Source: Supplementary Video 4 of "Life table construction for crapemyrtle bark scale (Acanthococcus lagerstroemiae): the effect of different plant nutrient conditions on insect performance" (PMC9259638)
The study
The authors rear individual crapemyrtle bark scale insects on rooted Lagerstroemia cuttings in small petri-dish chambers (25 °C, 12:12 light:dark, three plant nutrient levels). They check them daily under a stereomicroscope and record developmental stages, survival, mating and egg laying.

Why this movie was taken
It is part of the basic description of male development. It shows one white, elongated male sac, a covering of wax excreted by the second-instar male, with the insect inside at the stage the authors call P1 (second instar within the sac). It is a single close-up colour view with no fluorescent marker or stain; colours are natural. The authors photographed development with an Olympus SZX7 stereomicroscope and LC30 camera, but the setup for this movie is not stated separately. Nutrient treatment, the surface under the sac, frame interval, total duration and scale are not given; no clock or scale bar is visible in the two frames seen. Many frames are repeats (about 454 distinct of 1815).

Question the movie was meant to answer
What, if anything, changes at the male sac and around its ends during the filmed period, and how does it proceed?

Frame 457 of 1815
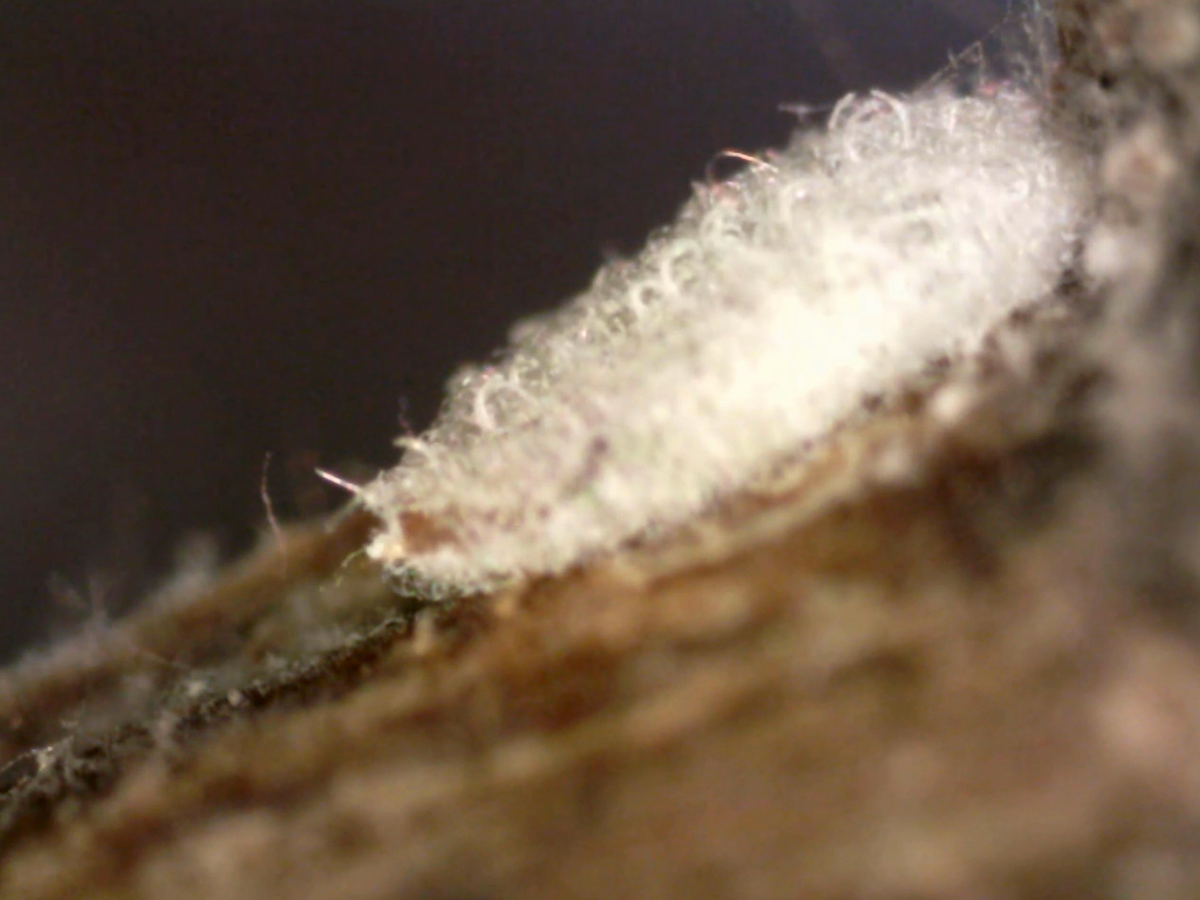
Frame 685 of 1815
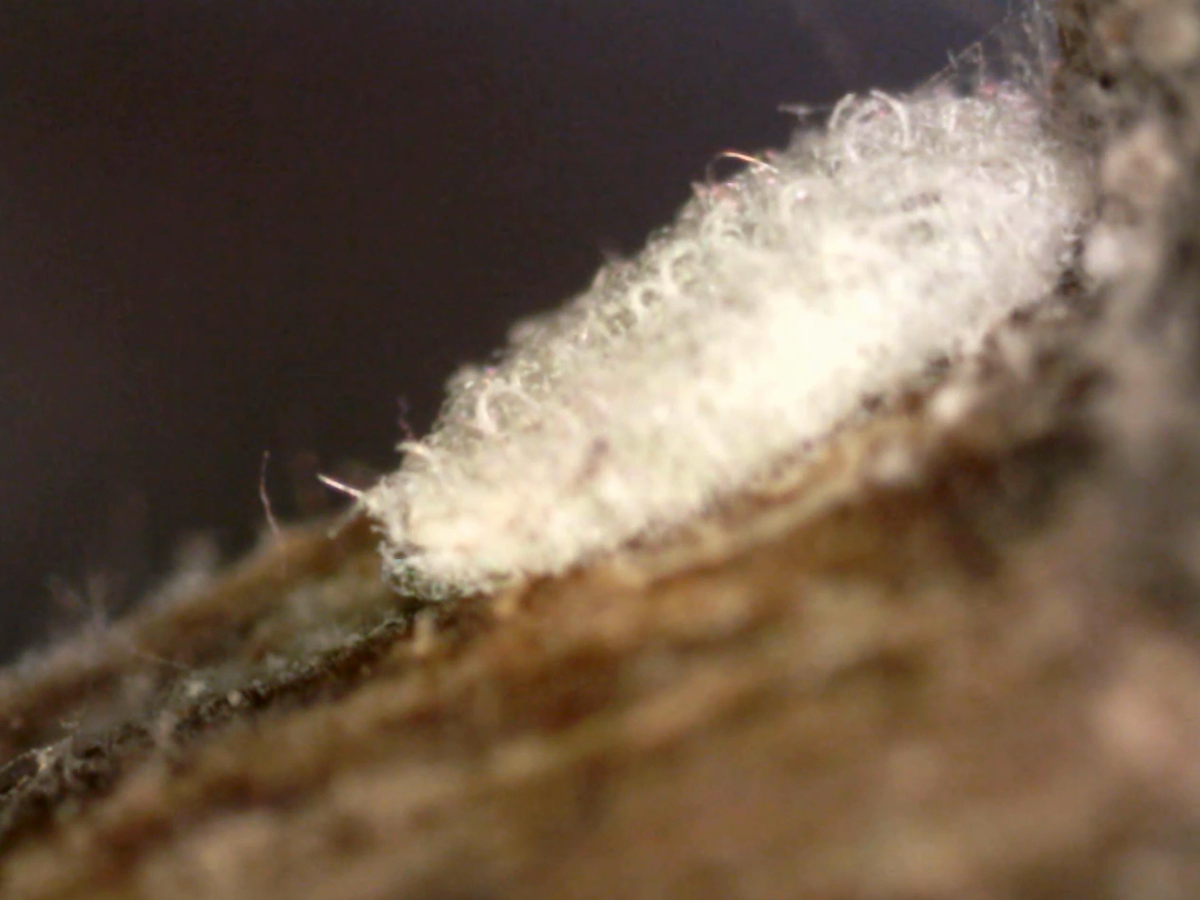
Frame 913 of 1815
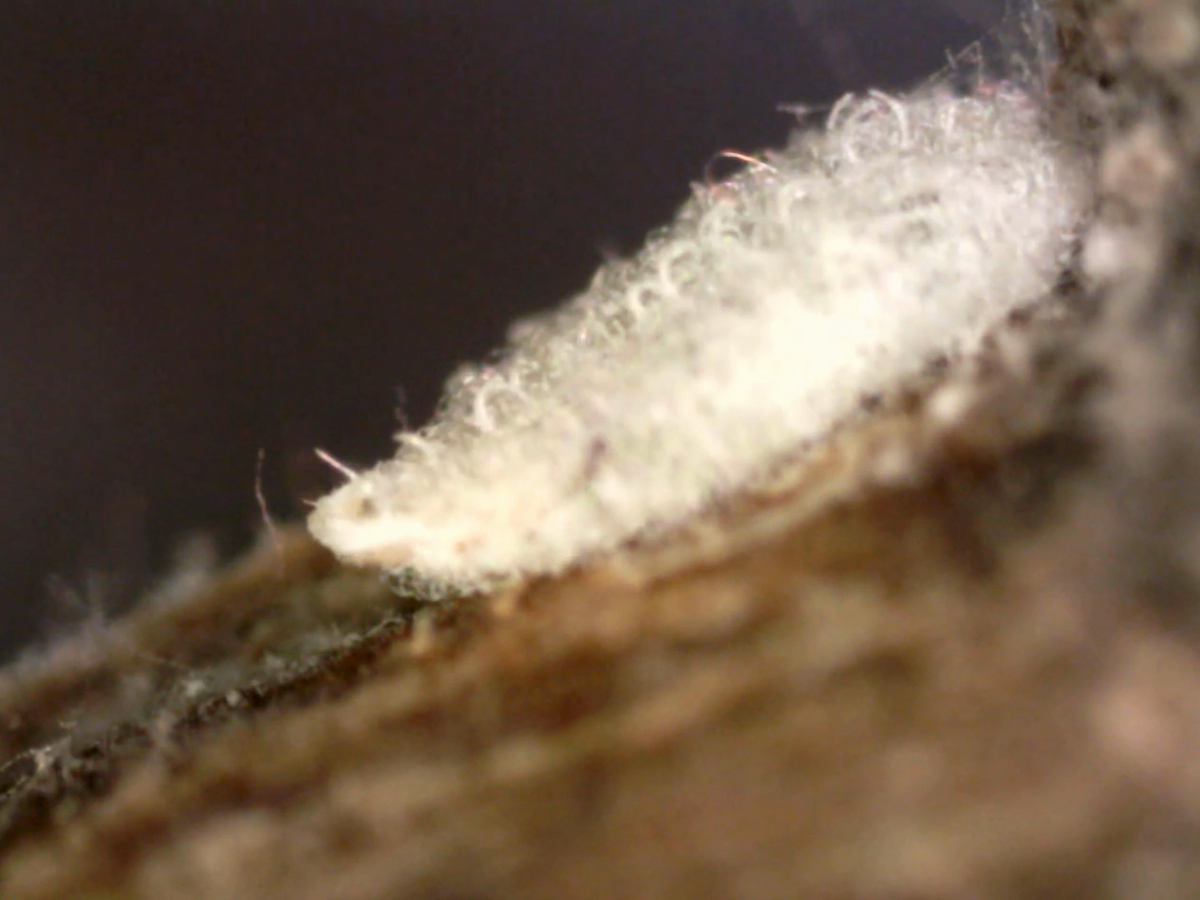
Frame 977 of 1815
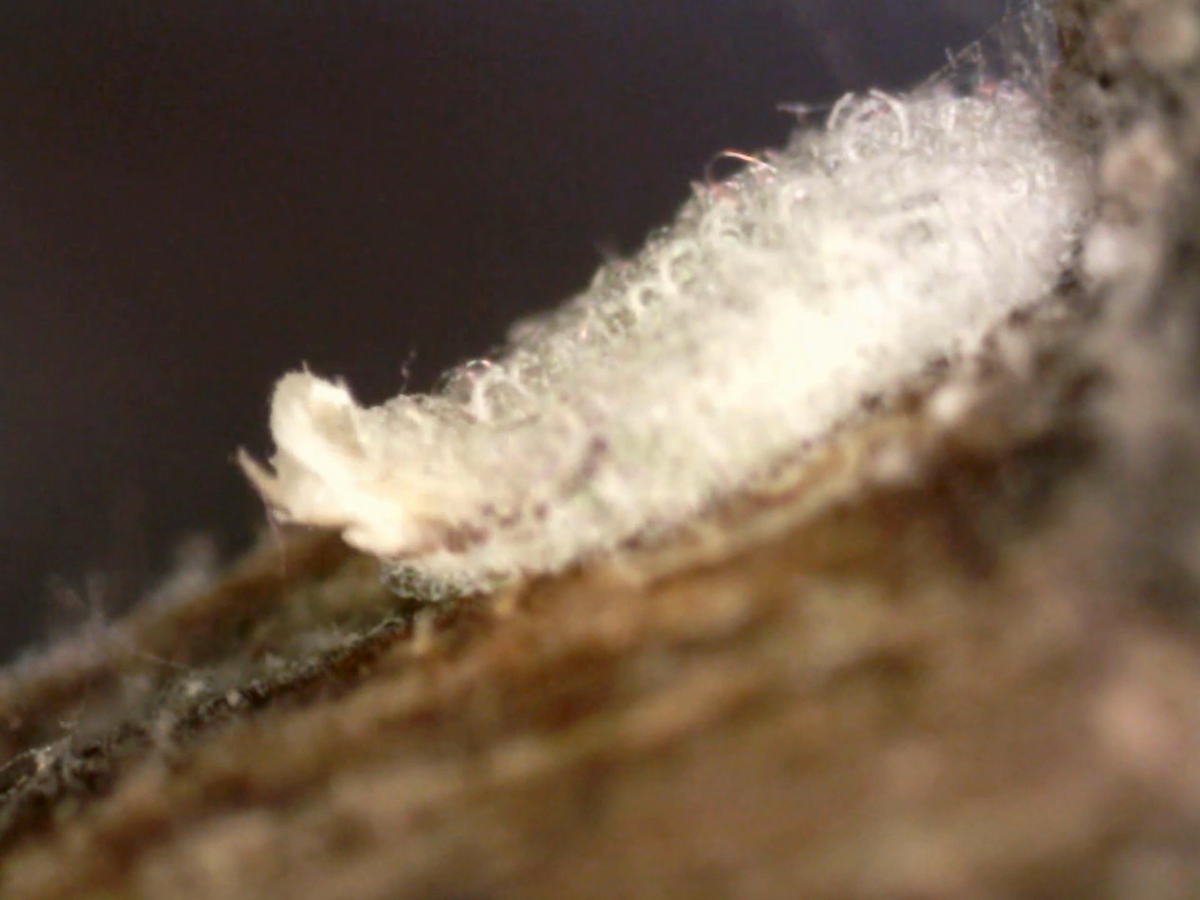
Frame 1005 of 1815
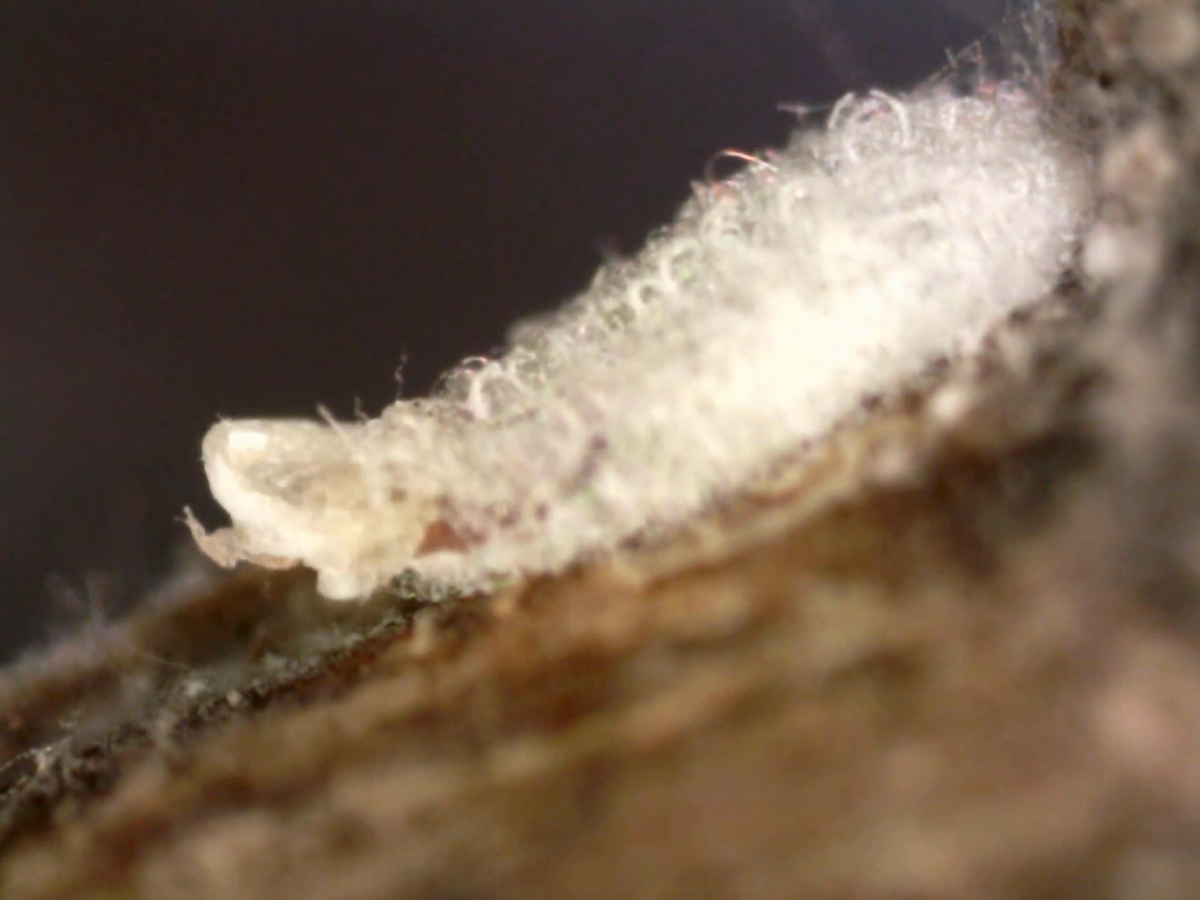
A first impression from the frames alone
The rear looks different in the two bouts, which may bracket when he leaves the old skin. In the first bout (about 363-570) the brown surface looks matt, lacks clear pale dots, and ends in a white tip with a swinging filament. In the second bout (about 1005-1109) the brown surface carries pale dots or glints and lengthwise lines, while a bright white tip now sits on the crumpled skin. Inference: the first bout may show the second instar still in his old cuticle, and the second the next stage. The white tip would then be the same wax-tufted anal end, first on the insect and later on the empty skin. That would put the loss of the skin from the rear between about 577 and 1005, partly out of sight.

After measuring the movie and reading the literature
Male scale's rear may leave old skin unseen
In one filmed male bark scale moulting inside its waxy sac, a dull brown rear end shows first, slips back out of sight, and then a pale cast skin is pushed out with a shinier brown body behind it, so the rear probably left its old skin while mostly hidden.

This is one insect and one moult, and the deciding test (opening sacs at each phase) was not possible.

A male crapemyrtle bark scale shows its rear twice at the opening of its wax sac. In the first bout (about 353-569) a brown surface ends in a white and cream tip with a swinging filament. In the second (about 997-1109) brown appears behind a crumpled pale skin, now with bright glints and lengthwise lines.

The difference is in the pixels. Bright spots surrounded by brown occur in 3 of 55 first-bout frames and 23 of 29 second-bout frames; artificial spots were recovered 74 of 78 times. Focus and light were stable. Against it, a cruder fixed-box test gave no difference (p=0.78), probably because wax edges fell inside the box, and exposed areas could not be matched.

The glints are weak evidence of a new stage. They move or vanish between sampled frames, the authors' extracted second instar is itself glossy, and colour barely differs. The claim that the white tip is one structure, first on the insect and later on the skin, did not pass: the later cap is about twice as large and no filament was seen.

The skin itself is better evidence. From 573 to 593 the brown drops from view and the tip follows; by 617-677 the hole is dark. What projects from 701 is pale: 24 of 24 sampled frames to 989 stay below the brown threshold, while 3 of 3 first-bout frames show 1,170-1,870 brown pixels. A tan band beneath it separates into a leg-like casing by 921-933. So the abdomen probably left the rear cuticle between about 573 and 701, narrower than the reader's 577-1005. However, 27-37% of the pale mass is saturated in most of those frames, and it stays full until it dulls and crumples after 989. A hidden abdomen leaving late remains possible, at about one in four.

The first-instar moult in Video 1 has a similar order, judged by eye in another instar. Videos 2 and 3 show no moult in sampled frames, so there is no replicate.

The authors already say that this movie shows the moult and expulsion of the skin. Only the order and timing of steps is added. Their Fig. S2 could not be displayed. Other opened papers describe backward emergence or displaced skins without this sequence. It is a modest detail of an expected moult.

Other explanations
1. Abdomen still inside the pale skin at 701-960, hidden by wax, leaving just before 977-997. For: full bright mass that dulls and crumples after 989; 27-37% saturation. Against: no pixels near brown in 24 of 24 sampled frames, and brown showed plainly in bout 1. About 25%. This still fits the reader's wider 577-1005 interval.
2. Rear already out of its cuticle in bout 1; the white tip is loose skin or carried wax. For: pale tip region already present and growing relative to brown at 573-585. Against: almost no glints, moving filament, no crumpled skin. About 15%.
3. Same cuticle in both bouts, glints from a different face, angle or wetness. For: the glints shift or vanish between frames four apart, so they are highlights; extracted N2 is glossy. Against: cast skin lies outside the body in bout 2. About 8% as a full account, but it seriously weakens the dots as evidence.
4. Focus, light or compression artefact. Against: equal sharpness, constant bark, injected spots recovered 74 of 78. Under 3%.

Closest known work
Nearest: PMC9259638 (source paper, opened): same species and movie; reports the moult and expulsion of the skin through the rear opening. Left as new: only the order and timing of steps in this one movie.
PMC9142946 (passages opened): cochineal females moult under wax and the white cast skin is displaced to the edge of the covering; different family and sex, no time course.
PMC3890662 (passages opened): cocoon-like covering in Eriococcidae, adult males always emerge backwards; no account of expelling the N2 skin in the passages read.
PMC5198226 (passages opened): this species, prepupae and pupae enclosed in white sacs; no moulting sequence in the passages read.
Searches found no stepwise account; older books and closed journals were not reachable.

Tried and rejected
Fixed-box top-hat: no difference between bouts (p=0.78); counts against the dots unless wax edges explain it, as I think. Mask-based top-hat: spots in 9% against 75% of frames at 2,000-4,000 px, replaced by the brown-surrounded detector with injection control. Strict area matching: not possible (1 second-bout frame). Hue as stage marker: too small. Tip matching by size and filament: failed. Dots as fixed body marks: rejected. Tan band under the pale mass as hidden body: not supported; a leg-like casing separates from it. Real time: no clock or frame interval.

